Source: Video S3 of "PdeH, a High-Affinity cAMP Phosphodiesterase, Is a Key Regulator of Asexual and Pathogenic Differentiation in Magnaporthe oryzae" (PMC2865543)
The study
The authors delete or tag two enzymes that break down the signalling molecule cAMP, the predicted high-affinity PdeH and low-affinity PdeL. They examine spore formation, cAMP levels, infection and where each enzyme sits in the cell. A spore (conidium) forms a germ tube, which then forms an infection structure called an appressorium.

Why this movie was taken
It is one of three time-lapse movies following tagged PdeH at successive stages of development; this one covers appressorium development (6–7 h post inoculation). The strain is the pdeH deletion mutant expressing GFP fused to PdeH from the MPG1 promoter. Green is GFP-PdeH; there is no other marker. Single panel, apparently epifluorescence. The printed clock runs from 360 to 373 m, read as minutes after inoculation; 47 frames, so about 17 s apart if evenly spaced. A scale bar is shown; the related figure gives 10 µm, but the movie caption does not state its length.

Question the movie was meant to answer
Where is GFP-PdeH in the cell during appressorium development, and does its distribution change over time?

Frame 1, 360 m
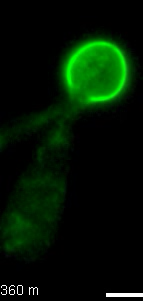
The rice-blast fungus is building its infection cell. A conidium germinates on a hard, hydrophobic surface, and its germ tube tip swells into an appressorium, which in other work melanizes, builds glycerol turgor and drives a peg into the leaf. Surface cues raise cAMP through adenylate cyclase, and cAMP activates protein kinase A to promote this switch. PdeH hydrolyses cAMP, so its location helps decide where the signal is damped. The movie asks where that is and whether it shifts over 13 minutes.

At 6 h the appressorium is already a rounded cell, and GFP-PdeH is concentrated along its periphery, probably at the plasma membrane, with a weaker, uneven pool in the cytoplasm. The rim breaks where the germ tube joins, so the enzyme is not enriched across the neck. That would fit a still-open cytoplasmic connection or a septum without PdeH; this frame cannot tell which. The tapered body below, probably the conidium, and the tube beside it carry only faint, patchy signal. PdeH is therefore most abundant in the appressorium, although the MPG1 promoter, known to be active during appressorium formation, may contribute, and the conidium may lie partly out of focus.

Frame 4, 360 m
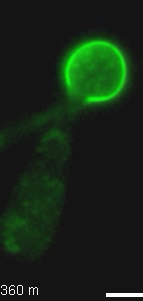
The appressorium keeps its PdeH at the periphery while its cytoplasm keeps moving. Over roughly 50 seconds the GFP-PdeH rim holds the same contour and the same gap at the germ tube neck, so the peripheral pool is stable in position. Individual molecules could still be exchanging, which a steady rim cannot reveal.

Inside, the weaker pool reshuffles from frame to frame: faint patches shift, and a dim area right of centre becomes distinct, then blurs. The dim areas are probably vacuoles or lipid bodies that exclude the enzyme, moving with the cytoplasm, though slight focus drift could contribute. The conidium also remains dynamic, as signal near its tapered end rearranges from a patch into an arch around a darker, possibly vacuolar space. That end now looks rounded and distinct from the neck, suggesting that the side tube is the germ tube feeding the appressorium. The background has risen, so small brightness differences say nothing about PdeH abundance.

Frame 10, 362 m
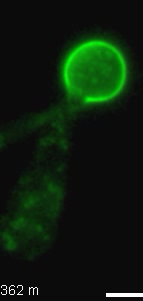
The appressorium holds its peripheral PdeH in place while its interior is remixed in tens of seconds. The GFP-PdeH rim keeps its contour to within about 1% over nearly two minutes, and its gap at the neck stays open. Inside, the weaker pool first gathers as streaks on the neck-side flank, leaving the opposite side dim, then spreads out again and ends as fine, shifting speckles. The flank nevertheless stays about a third brighter than the opposite side. This partly reversible movement fits cytoplasmic streaming around organelles that exclude the enzyme better than steady transfer to the membrane. In the neck, a small dim pocket edged on its tube side by a faint curved signal shows in most of these frames. It could be a vacuole lodged there, cytoplasm around an organelle or an early crosswall, and GFP-PdeH alone cannot identify it.

In the conidium, the apical arch breaks into patches and the body's signal looks more punctate, possibly enzyme on vesicles or cytoplasm squeezed between vacuoles. Some of this signal now reaches the germ tube, so my earlier reading of a separate, rounded conidium end is less secure: the two may join or merely overlap.

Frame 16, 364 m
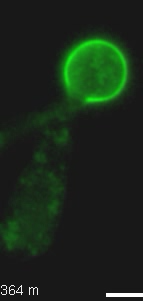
The appressorium keeps PdeH at its periphery while the cell itself widens slightly and its internal pool is mixed again. The GFP-PdeH rim and its neck gap persist, with no spread of the rim into the germ tube, but the outline is now about 3% larger in radius than in the first minute. The rim is no sharper, so slow growth is likelier than a change of focus, though focus is not excluded. Inside, signal twice gathers as a broad patch beneath the neck-side flank, with small spots opposite, and each time disperses into mottling within tens of seconds. The flank patch fades without strengthening the adjacent rim, so streaming around organelles remains likelier than net delivery to the membrane. The flank's earlier excess over the opposite side has largely gone.

The dim pocket and curved edge in the neck fade and return within this interval at the same place, which fits a structure seated there, such as a vacuole or a developing septum, better than passing cytoplasm.

In the conidium, apical patches regroup while puncta collect mainly along its sides and base, perhaps around vacuoles; autofluorescence could contribute. The side tube's signal now leads to the neck while the conidium's ends short of it, favouring the tube as the appressorium's germ tube again.

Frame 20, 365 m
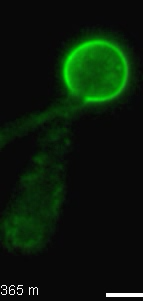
The appressorium's internal PdeH pool moves outward from the cell's middle while the cortical pool stays in place. In about a minute, GFP-PdeH patches near the centre break up, briefly regroup as small central spots, then clear, leaving a broad dim core with patches and puncta beneath the rim, mostly on the side away from the neck. The enzyme is probably being excluded by vacuoles or lipid bodies shifting into the middle. In other work, appressorial vacuoles coalesce as lipid is consumed, but focus drift or another streaming cycle fits too, so the core must persist to count.

The rim's flank beside the neck looks slightly longer and sharper, but the gap remains, and a darker background and focus prevent calling this recruitment. The germ tube runs evenly into the neck, supporting it as the appressorium's stalk.

In the conidium, basal puncta rearrange into a ring, perhaps around a vacuole or outlining the basal cell of this normally three-celled spore; apical patches fade.

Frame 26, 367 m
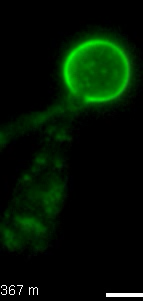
The appressorium's internal PdeH shifts from diffuse patches to discrete spots, while its cortical rim stays peripheral and creeps toward the neck. For roughly a minute a dim core persists, drifting and widening as GFP-PdeH lies mostly near the periphery. Separate puncta then appear at the edges of the core, scatter through the interior and end mainly in the neck-side half, with one near the centre. This re-entry weakens my suggestion of coalescing vacuoles and favours moving organelles or another streaming cycle. The puncta may be PdeH on vesicles or endosomes; other work places upstream cAMP-signalling proteins on late endosomes in this fungus (PMC3731250). Small cytoplasmic pockets between organelles, or a shifted focal plane, could look the same.

The rim's flank end extends toward the germ tube, leaving the gap roughly a sixth narrower than a minute and a half ago but still open, and the outline has widened by a further 2% or so. The neck may be narrowing, or cortical PdeH may be spreading toward it. The rim does not thin as the puncta come and go, so they give no sign of net exchange with it.

In the conidium, the basal ring opens into an arch, then a slanting band, while signal gathers along one flank. Such remodelling within a minute fits cytoplasm moving around vacuoles better than a fixed basal-cell outline.

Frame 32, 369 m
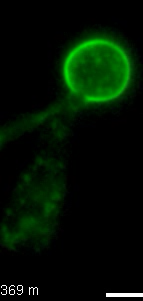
The appressorium keeps its cortical PdeH at the periphery while its internal pool alternates between spots and diffuse signal. The puncta in the neck-side half give way within tens of seconds to a broader patch under that flank. Spots then reappear near the centre and away from the neck, before the interior becomes mottled around an irregular dim core. The shift to discrete spots in my last note was therefore a passing phase. No spot can be followed between frames about 17 seconds apart. That would fit moving endosomes, since in other work the cAMP regulator Rgs1 rides mobile late endosomes in both directions at 4 h (PMC3731250), but equally cytoplasm shifting between organelles or in focus.

The rim and its narrowed neck gap hold over this interval. In this fungus, tagged adenylate cyclase lay on tubular compartments in the cytoplasm at 4 h (PMC3731250), so cortical PdeH need not sit where cAMP is made. It would probably hydrolyse cAMP arriving at the membrane, leaving the internal pool nearer that source.

In the conidium, the basal band lasts about a minute, then fragments, while puncta line the flanks around a dimmer, probably vacuolar middle. It remodels more slowly than the appressorium's interior.

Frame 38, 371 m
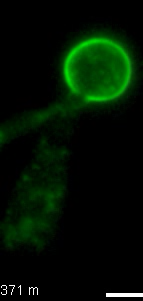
The appressorium's internal PdeH settles into a lopsided arrangement, while the cortical rim stays at the edge of a cell that is still slowly widening. Over about 1.5 minutes the irregular dim core gathers into a smoother dim zone on the neck-facing side of centre, leaving the opposite half about a quarter brighter. This reverses the start of the movie, when the neck-side flank held the excess. The change comes mostly from dimming of that flank, whose own rim remains the brighter side, so uneven illumination does not explain it. The zone outlasts the puncta, which appear near the centre, fade, return briefly on both sides and blur again. An enzyme-excluding vacuole or cluster of lipid bodies would explain this, so the coalescence I had downgraded is possible again, though slow streaming or focus drift is not excluded. The rim and its neck gap persist, so the internal rearrangement gives no sign of supplying or draining the cortex.

In the conidium, the apical patch beneath the germ tube disappears within tens of seconds; small spots appear farther back, and the signal now ends short of the tube. This fits mobile cytoplasm in a tip lying against or under the tube. Basal and flank patches persist, but their puncta merge into diffuse signal, perhaps through defocus.

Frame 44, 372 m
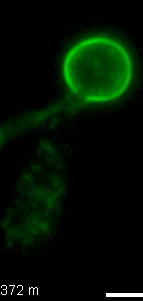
The appressorium partly loses the lopsided arrangement of its internal PdeH, while the cortical pool again stays at the periphery. For about a minute the half away from the neck holds roughly 40% more GFP-PdeH, the strongest imbalance so far, as patches that shift beneath the rim. The contrast then softens within tens of seconds, leaving a broad, dim middle with a faint spot near the centre and diffuse signal toward the far edge, which stays the brighter side. The dim zone lasted a few minutes at most before losing its shape, which weakens the case for vacuoles coalescing for good and again favours organelles carried by streaming, or focus drift. The rim and neck gap do not respond. The dim pocket with a curved edge is again visible in the neck through most of these frames, at nearly the same place as before, so it is probably a lasting feature of the neck, such as a lodged vacuole or a septum, which PdeH alone cannot tell apart.

In the conidium, apical signal returns as a chain of puncta approaching the germ tube, then leaves an arch at the tip with small spots beyond it. The previous retreat was therefore temporary. The tip probably reaches the tube, but these spots cannot show whether the two are connected.

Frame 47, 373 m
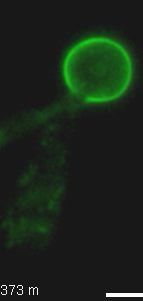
The appressorium ends the movie with PdeH still at its periphery, on an outline about a tenth wider than at the start and with a narrower gap at the neck. Inside, GFP-PdeH favours the half away from the neck, evens out with a few small spots, and last forms a faint ring near the centre. The ring could be enzyme around a vacuole or other organelle, but it appears in one frame with a raised background. The dim pocket and curved edge in the neck blur, then return, so they probably mark a lasting structure there rather than passing material; a septum remains possible but unproven.

In the conidium, the apical arch breaks up and signal shifts to one flank, leaving a dark, perhaps vacuolar space opposite; puncta again approach the germ tube, and the basal patch persists.

For this cell, the answer is a lasting peripheral domain, probably at the plasma membrane and open at the neck, on a slowly widening cell, plus a mobile internal pool. Beneath its rapid mixing, that pool has moved from favouring the neck-side flank to favouring the opposite side, and has dimmed by about a quarter relative to the rim; bleaching or focus could contribute to the dimming. Without a membrane marker or photobleaching, neither membrane identity nor molecular exchange is settled.

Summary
In germinating *M. oryzae*, surface cues raise cAMP, which drives appressorium formation, and PdeH hydrolyses that cAMP. From 360 to 373 m the appressorium kept GFP-PdeH concentrated in a peripheral rim, probably at the plasma membrane and interrupted at the germ tube neck. The cell's outline widened steadily by roughly a tenth, mainly away from the neck, and the gap narrowed by about a third without closing. The rim therefore stayed peripheral on a cell that was apparently still enlarging.

A weaker internal pool changed within tens of seconds: mottled at 360 and 362 m, with scattered spots at 367 m, lopsided at 371 m, and with a faint central ring at 373 m. Streaming around vacuoles, lipid bodies or vesicles would explain this, though focus drift could contribute. Beneath the mixing, the neck-side flank went from about 30% brighter than the opposite side to 10-30% dimmer. A small dim pocket with a curved edge recurred in the neck. The conidium and germ tube carried weaker signal, and the conidium's patches kept rearranging.

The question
The movie answers this partly. GFP-PdeH is mainly at the appressorium periphery throughout, with less in the interior, germ tube and conidium, and this main pattern does not change. Three slower changes do occur. The rim extends toward the neck, mostly by 368 m. The internal pool changes sides and dims by about a quarter relative to the rim. The germ tube rises from about 15% to 25% of the rim's brightness while the conidium fades; more enzyme in the tube or better focus on it could explain this. The interior also dims against the rim in the study's earlier movie of the hooking stage, so bleaching or focus may contribute and net movement to the membrane is not shown. That movie already has a rim at the swollen germ tube tip, whereas the one at 2-3 h shows patches and no continuous rim. Without a membrane marker, the rim's identity is only probable. One cell over 13 minutes, with fading signal, varying background and expression from the MPG1 promoter, cannot establish native abundance.

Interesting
1. The appressorium appears to enlarge while its rim stays continuous, and the internal pool comes to favour the side that expands. New membrane may be carrying PdeH, or existing enzyme may be spreading, while cytoplasm fills the growing side. Enlargement is moderately likely: it is steady and the rim gets no sharper, but a focus shift could still mimic it. Z-stacks with a membrane dye, plus photobleaching of the rim, would test this.

2. The rim's gap narrows, and a dim pocket with a curved edge recurs at one place in the neck. This could reflect neck constriction or early septation, a lodged vacuole, or PdeH spreading toward the neck. Confidence is low to moderate, because focus alone could sharpen the rim's end. Imaging a septin, actin or cell-wall marker for longer would distinguish these.

3. The conidium's basal signal seems to retreat toward the germ tube between 360 and 373 m. Its contents may be moving toward the appressorium, as known for later development (PMC11808454), or vacuoles may be expanding. Confidence is low: the germ tube shifts the same way by up to about half as much, so part is drift, and the signal is faint and bleaching. Brightfield outlines, a vacuole dye and an untagged control for autofluorescence would help.

